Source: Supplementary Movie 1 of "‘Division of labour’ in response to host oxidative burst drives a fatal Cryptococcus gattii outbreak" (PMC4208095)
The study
The authors study the pathogenic yeast Cryptococcus gattii, comparing outbreak and non-outbreak strains. They look at mitochondrial shape, growth inside macrophages and responses to stresses that a yeast may meet inside a host cell.

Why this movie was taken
To follow mitochondria over time in live yeast of the outbreak-background strain AIg54 (derived from R265). AIg54 expresses HEM15-GFP, a mitochondrial enzyme (ferrochelatase) fused to GFP, so the signal marks mitochondria. According to the methods, the three-dimensional imaging was done in PBS containing 0.7 mM hydrogen peroxide; no macrophage is mentioned for it. Single panel. Each frame is a confocal projection of 73 z-planes (the methods say 74 were captured), taken every 60 s for 40 min; the printed clock runs from 1 to 40 min. Colour codes depth, not different markers: each plane has its own colour, so signal spread over many planes looks mixed and unsaturated, while signal confined to few planes looks more uniform and saturated. Scale bar 1 µm.

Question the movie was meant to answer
What do the shape and arrangement of the mitochondria do over this period, and if they change, when and how?

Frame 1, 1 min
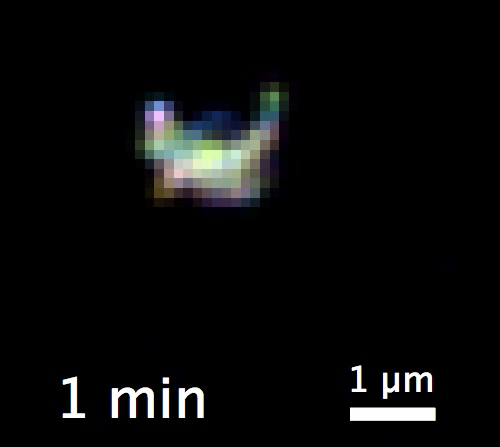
The system is the mitochondrial compartment of a live *Cryptococcus gattii* yeast, shown by HEM15-GFP. Ferrochelatase inserts iron into protoporphyrin to make haem and, in other yeasts, sits on the matrix side of the inner membrane, so the signal should trace the organelle's interior. The cell wall, capsule, nucleus and vacuole are unlabelled. In well-studied yeasts, mitochondria are shaped by a balance of fusion (mitofusin and OPA1-type GTPases) and fission (dynamin-related Dnm1), with actin and cortical tethers setting their position. Peroxide, which host phagocytes also produce, can damage haem and iron-sulphur proteins and shift that balance; the experiment asks whether this strain's mitochondria fragment, hold their form or join into tubules under it.

At 1 min the mitochondria form a compact cup, just under 2 µm across, with a thick base and two short arms. Mixed depth coding in the base means that mitochondrial material is stacked through many planes, while the arm tips, more uniform in depth, are probably single projections confined to fewer planes. The cup probably bends around an unlabelled organelle or follows the cell cortex. At this resolution, one continuous mitochondrion and several closely packed ones look alike. Because the time since peroxide addition is not given, this may not be the unstressed state.

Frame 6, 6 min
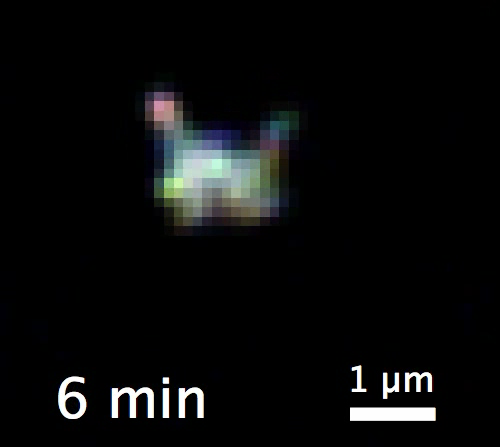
The mitochondria hold together as one compact mass while reshaping slightly: over these five minutes there is no visible fragmentation and no spread into a wider tubular network. The body deepens from a shallow cup into a blockier mass and keeps its mixed depth coding, so mitochondrial material remains stacked through many planes. The first arm becomes narrower and more distinct, and its tip changes depth between 4 and 5 min, while the opposite arm stays thin and leans outward. From 4 min, a small spot at the body's flank is confined to few planes, perhaps a short tubule end or a bulge.

Actin-based movement and local bending of the membranes could produce these submicron changes within minutes, without fusion or fission. A slight tilt of the cell could account for some of them, although the arms' unequal changes suggest some internal rearrangement. The shallow notch at the base at 6 min is too new and too small to call division. Any peroxide response has not yet altered the overall arrangement.

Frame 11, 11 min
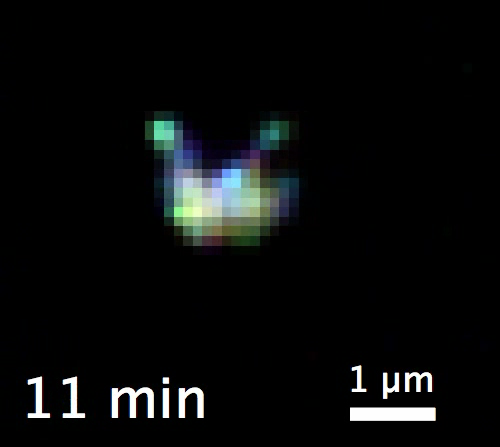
The mitochondria keep remodelling as one compact mass, mainly by moving their projections, with no sustained separation or spreading into a network. The first arm's tip shifts through a series of depth codes between 7 and 11 min, ending close to that of the opposite tip, whose depth and position barely change. That unequal movement fits a flexible tubule end swinging through depth, perhaps pulled by actin or released from a tether, better than a simple drift of the whole cell, although rotation about the steadier arm remains possible. The mass as a whole is also creeping sideways, about 0.4 µm since 1 min, so the cell itself is probably moving a little.

The flank spot juts out as a short stub at 8 min and then draws back, while a faint lobe persists on the opposite flank from 8 min. The body is still flat-topped between the arms at 10 min; by 11 min it sinks there, restoring a cup, and parts of it become more uniform in depth, so the stacked material is probably rearranging. The basal notch comes and goes, which weakens it as a sign of fission. Such reversible bending needs neither fission nor fusion, and without an untreated cell it cannot be ascribed to peroxide.

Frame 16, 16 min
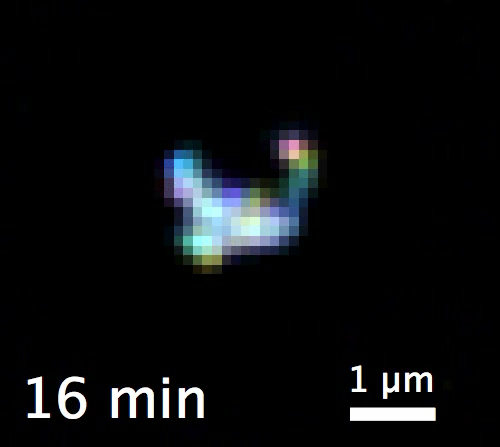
The mitochondria begin to open out from a compact mass into a more drawn-out, branched form, still without a visible break. The opposite arm, steady until now, changes most: it kinks and changes depth at 13 min, stands upright from the body's outer flank by 14 min, and curls inward by 16 min. Its depth codes run in sequence along its length, as expected of one continuous tubule crossing the planes obliquely. It may have been pulled out of the stacked body, perhaps along actin, or simply swung into view.

The first arm splays outward, and its tip shifts depth only at 15–16 min. These staggered movements argue against rotation of a rigid cup, and the opposite arm can no longer be treated as a fixed pivot. A basal lobe persists from 13 min, while the body thins into a band. This hints at tubules emerging, but unfolding existing membrane could produce it without fusion, and a peroxide effect remains unproven.

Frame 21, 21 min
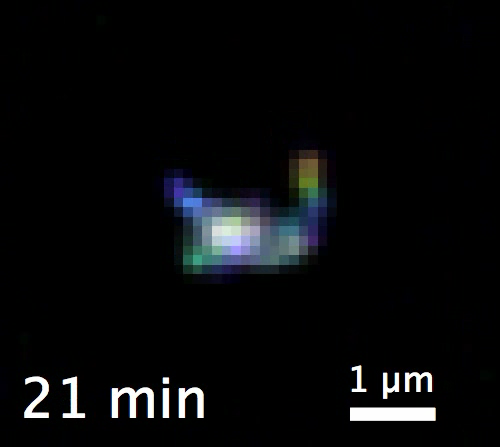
The mitochondria largely keep the arrangement they reached by 16 min, two arms on one band-like body, and refine it without a visible break or further branching. The opposite arm keeps its ordered depth sequence in every frame, which strengthens the case for a lasting, continuous tubule. Its inward hook straightens by 21 min as the tip's depth range narrows, so the tubule end has probably swung or partly withdrawn. The basal lobe is less steady: it flattens into a corner of the body, stands out faintly at 19 min and flattens again, as a bulge or a tubule end seen at changing angles might.

The first arm changes fastest. Still broad at 17 min, by 19 min it is a thin, outward-leaning taper confined to fewer planes. By 21 min its tip is also dimmer and has moved further toward one end of the depth code. Stacked membrane may have slid back into the body, or a second overlapping tubule moved away; stretching is possible, and so is tilting toward the edge of the imaged depth.

The middle of the body stays about 0.6–0.9 µm deep, so the thinning into a band persists. By 21 min its brightest material lies beside the first arm, with a dimmer bridge toward the other. That could be local thinning, but one frame cannot establish constriction or fission. Peroxide has still not caused visible fragmentation.

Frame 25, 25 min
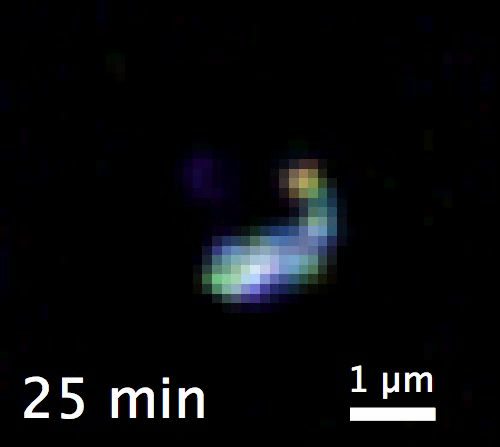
The mitochondria nearly separate for the first time, as the first arm fades toward one limit of the depth code and the rest draws into one curved, tubule-like form. The first arm still joins the body clearly at 22 min. At 23 min its far end is a dim spot on a link about half as bright as itself. At 24 min only a faint patch remains, but signal more than half as bright still reaches the body. At 25 min the link is about a fifth as bright as the patch, close to background. Fission is therefore not shown. The arm's depth code has shifted steadily in one direction as it dimmed, so the arm probably tilts or slides toward the edge of the imaged depth, where a thin connection would be lost first; a cut at 25 min by Dnm1, the dynamin-related protein that divides mitochondria in other yeasts, remains possible.

A basal point juts out at 23 min and is gone by 24 min. The body then lengthens and runs smoothly into the opposite arm, which keeps its depth sequence and hooks inward again. The dim bridge seen at 21 min has filled in, so it was not an early break. Sliding or unfolding membrane could produce this without fusion. There is no general fragmentation, and peroxide's role remains untested.

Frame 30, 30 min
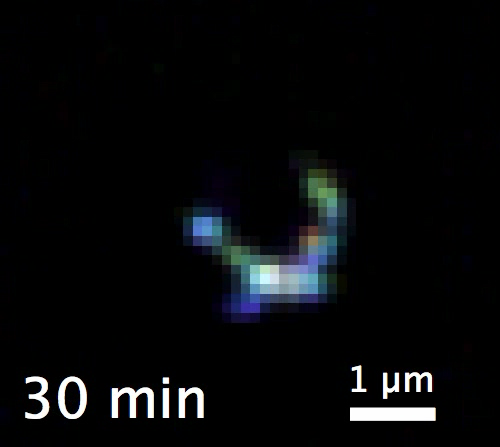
The mitochondria unfold from the smooth curved body into a thinner, branched form, most quickly at 26–27 min. A new arm emerges on the first arm's side by 27 min and persists, while the body beneath it narrows. Its membrane probably comes from the formerly stacked body, pulled or slid outward, which needs neither fission nor fusion. By 29–30 min its tip is a compact bead on a slender but continuous neck: perhaps a swelling, or a tubule end turned along the viewing axis, but not a break.

At 26 min a streak nearly as bright as the faint patch joins the patch to the body. That supports an intact, poorly detected first arm; brief refusion after a cut is also possible. The patch coexists with the new arm at 27 min at a different depth, almost vanishes at 28 min and is faintly present again at 29–30 min. This flicker fits a part lying at the edge of the imaged range better than a fragment that is lost.

A basal lobe recurs at its own depth, perhaps another branch. The opposite arm persists, its tip changing depth only at 30 min. General fragmentation remains absent.

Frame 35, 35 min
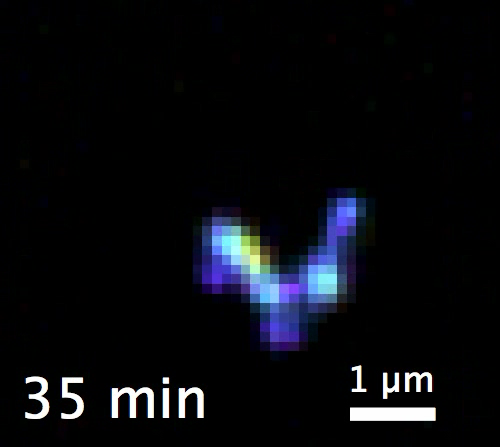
The mitochondria draw their central mass out into branches, ending as a Y of slender tubules rather than fragments. The step comes at 32 min: the newer arm's bead and neck become a longer, thicker tubule crossing several depths, which favours a tubule end seen end-on over a swelling. The tip it gains lies near the faded patch of the first arm and close to it in depth, so the newer arm may include the first arm come back into view. A rounded basal lobe pushes out and persists as a stem while the body narrows, so the stacked membrane probably slid outward. The stem's depth code differs from that of the earlier lobe and shifts steadily, so it is probably another part of the organelle.

A flank spot at the opposite arm's base persists from 32 min, linked by dim signal: a bend or short branch rather than a separate organelle. The opposite arm loses its hook by 34 min and much of its depth sequence by 35. Arm tip, spot and stem all shift depth the same way over 33–35 min, while the middle of the newer arm shifts the other way. Parts on the two sides moving oppositely through depth suggest a tilt of the cell or organelle rather than a plain vertical drift. Neither fusion nor a peroxide effect is shown.

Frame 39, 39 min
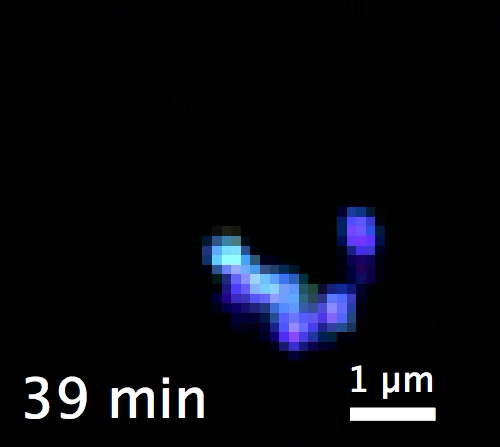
The mitochondria gather most of their material into one oblique tubule, while the opposite arm thins almost to separation. Its neck is dim but continuous at 36–37 min. At 38 min the tip is a dimmer bead whose neck is only about a quarter as bright as itself, though still above background, and at 39 min the bead is brighter and longer, with a faint tail reaching down to the spot at the arm's base. A constriction preparing for fission could produce this, but so could a neck too thin to record well as it tilts through depth. No completed cut is seen, though blurred signal from closely spaced ends would look the same. The tail also favours reading the basal spot as a bend in this arm. The arm tip is nearest one end of the depth code at 38 min, where its neck is dimmest, as the first arm was when it faded, so position in depth may again explain the weak link.

The newer arm briefly shortens to a bright, compact form at 36 min, then extends again and aligns with the body. The Y seen at 35 min was transient: its stem shrinks to a point by 39 min. Most depth codes converge, suggesting the organelle flattens or tilts. No general fragmentation is visible, and peroxide's role remains unresolved.

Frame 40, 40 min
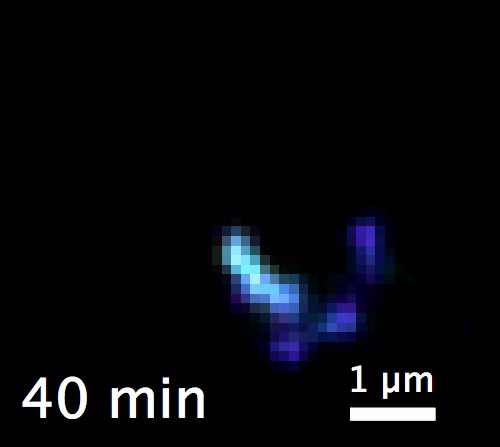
The mitochondria thin out again at their junctions, ending as a slender main tubule with dimly linked branches. The main tubule loses most of the differently coded material along its lower flank and becomes narrower and more uniform in depth. The basal point lengthens into a lobe behind a dim but continuous waist, so the Y-like branching seen at 35 min recurs rather than being lost. The opposite arm's bead stretches into a dim rod that reaches the basal spot through a neck about a quarter as bright as the rod. The arm therefore ends thinly linked, neither clearly cut nor restored.

The dimming is mostly in parts near one depth extreme, while the main tubule stays bright. Material leaving the imaged depth could therefore explain it, as could thinner membrane or early fission; uniform bleaching could not.

Over 40 min, a compact cup has opened, reversibly and unevenly, into tubular branches without general fragmentation. The whole structure has also crept about 1.8 µm sideways and shifted toward one end of the depth code, so part of the change in outline is probably movement or tilt of the cell. Fusion and peroxide's role remain unproven.

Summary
The mitochondria of this live yeast, marked by HEM15-GFP, change from a compact, stacked cup into slender, branched tubules. At 1 min a thick body carries two short arms. Until 11 min mainly the projections move, then from 12–16 min the arms splay and a basal lobe appears. At 22–25 min the first arm fades to a patch whose link to the body is almost lost at 25 min, as the rest draws into a curved tubule; a clear streak at 26 min argues against a lasting cut. A new arm emerges by 27 min, lengthens at 32 min, and contributes to a Y by 35 min. At 38–40 min the opposite arm thins to a bead, then a rod, on a dim neck beside a slender main tubule. In other yeasts, fusion, Dnm1-driven fission, actin and tethers set such shapes; here, unfolding or sliding of existing membrane could suffice. The whole structure also drifts about 1.8 µm, fairly steadily, and its depth codes converge toward one extreme, so cell movement or tilt probably contributes.

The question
The mitochondria become more tubular and branched, unevenly and with reversals, but neither fragment generally nor build an extensive network. The movie answers partly. Compare the stacked cup at 1 and 11 min with the curved tubule at 25 min, the Y at 35 min and the slender branches at 40 min; the main steps come at 12–16, 22–27 and 32–35 min. The changes in shape are clear, but how they arise is not. No frame proves fusion or completed fission, and material leaving the imaged depth could mimic breaks or thinning. With one cell, no untreated control and no stated time of peroxide addition, cause and generality remain open. In the related C. neoformans, under other culture conditions, 1 mM peroxide left half of the cells with fragmented mitochondria at 3 h, and tubular forms increased later (PMC6222134), so 40 min may be too short to show the full response.

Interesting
The arms thin almost to separation when their tips lie near the same depth extreme: the first arm at 23–28 min, the opposite arm at 38–40 min. Each tip had moved toward it in the same direction, over about 8–26 and 17–38 min. Necks lost near the edge of the imaged depth therefore seem likelier than two fission events, but stalled fission or brief refusion cannot be excluded. A deeper image stack, a Dnm1 mutant, or photobleaching one arm and watching for recovery across the neck would test continuity.

The mitochondria keep a longest dimension of 1.9–2.3 µm throughout, despite reshaping, and an unlabelled gap usually lies between the arms. They may be wrapped around a nucleus or vacuole, or held against the cortex. The constant span is fairly certain, its cause a guess; nuclear, vacuolar and cell-wall markers would test it.

The arms remodel at different times: the first arm's tip shifts through depth at 7–11 min while the opposite arm stays steady until 13 min. Separate tethers or actin attachments could explain this, as could partial rotation about the steadier arm. Independent movement is moderately supported, the mechanism speculative; imaging with an actin marker, then actin depolymerisation with and without peroxide, would test it.

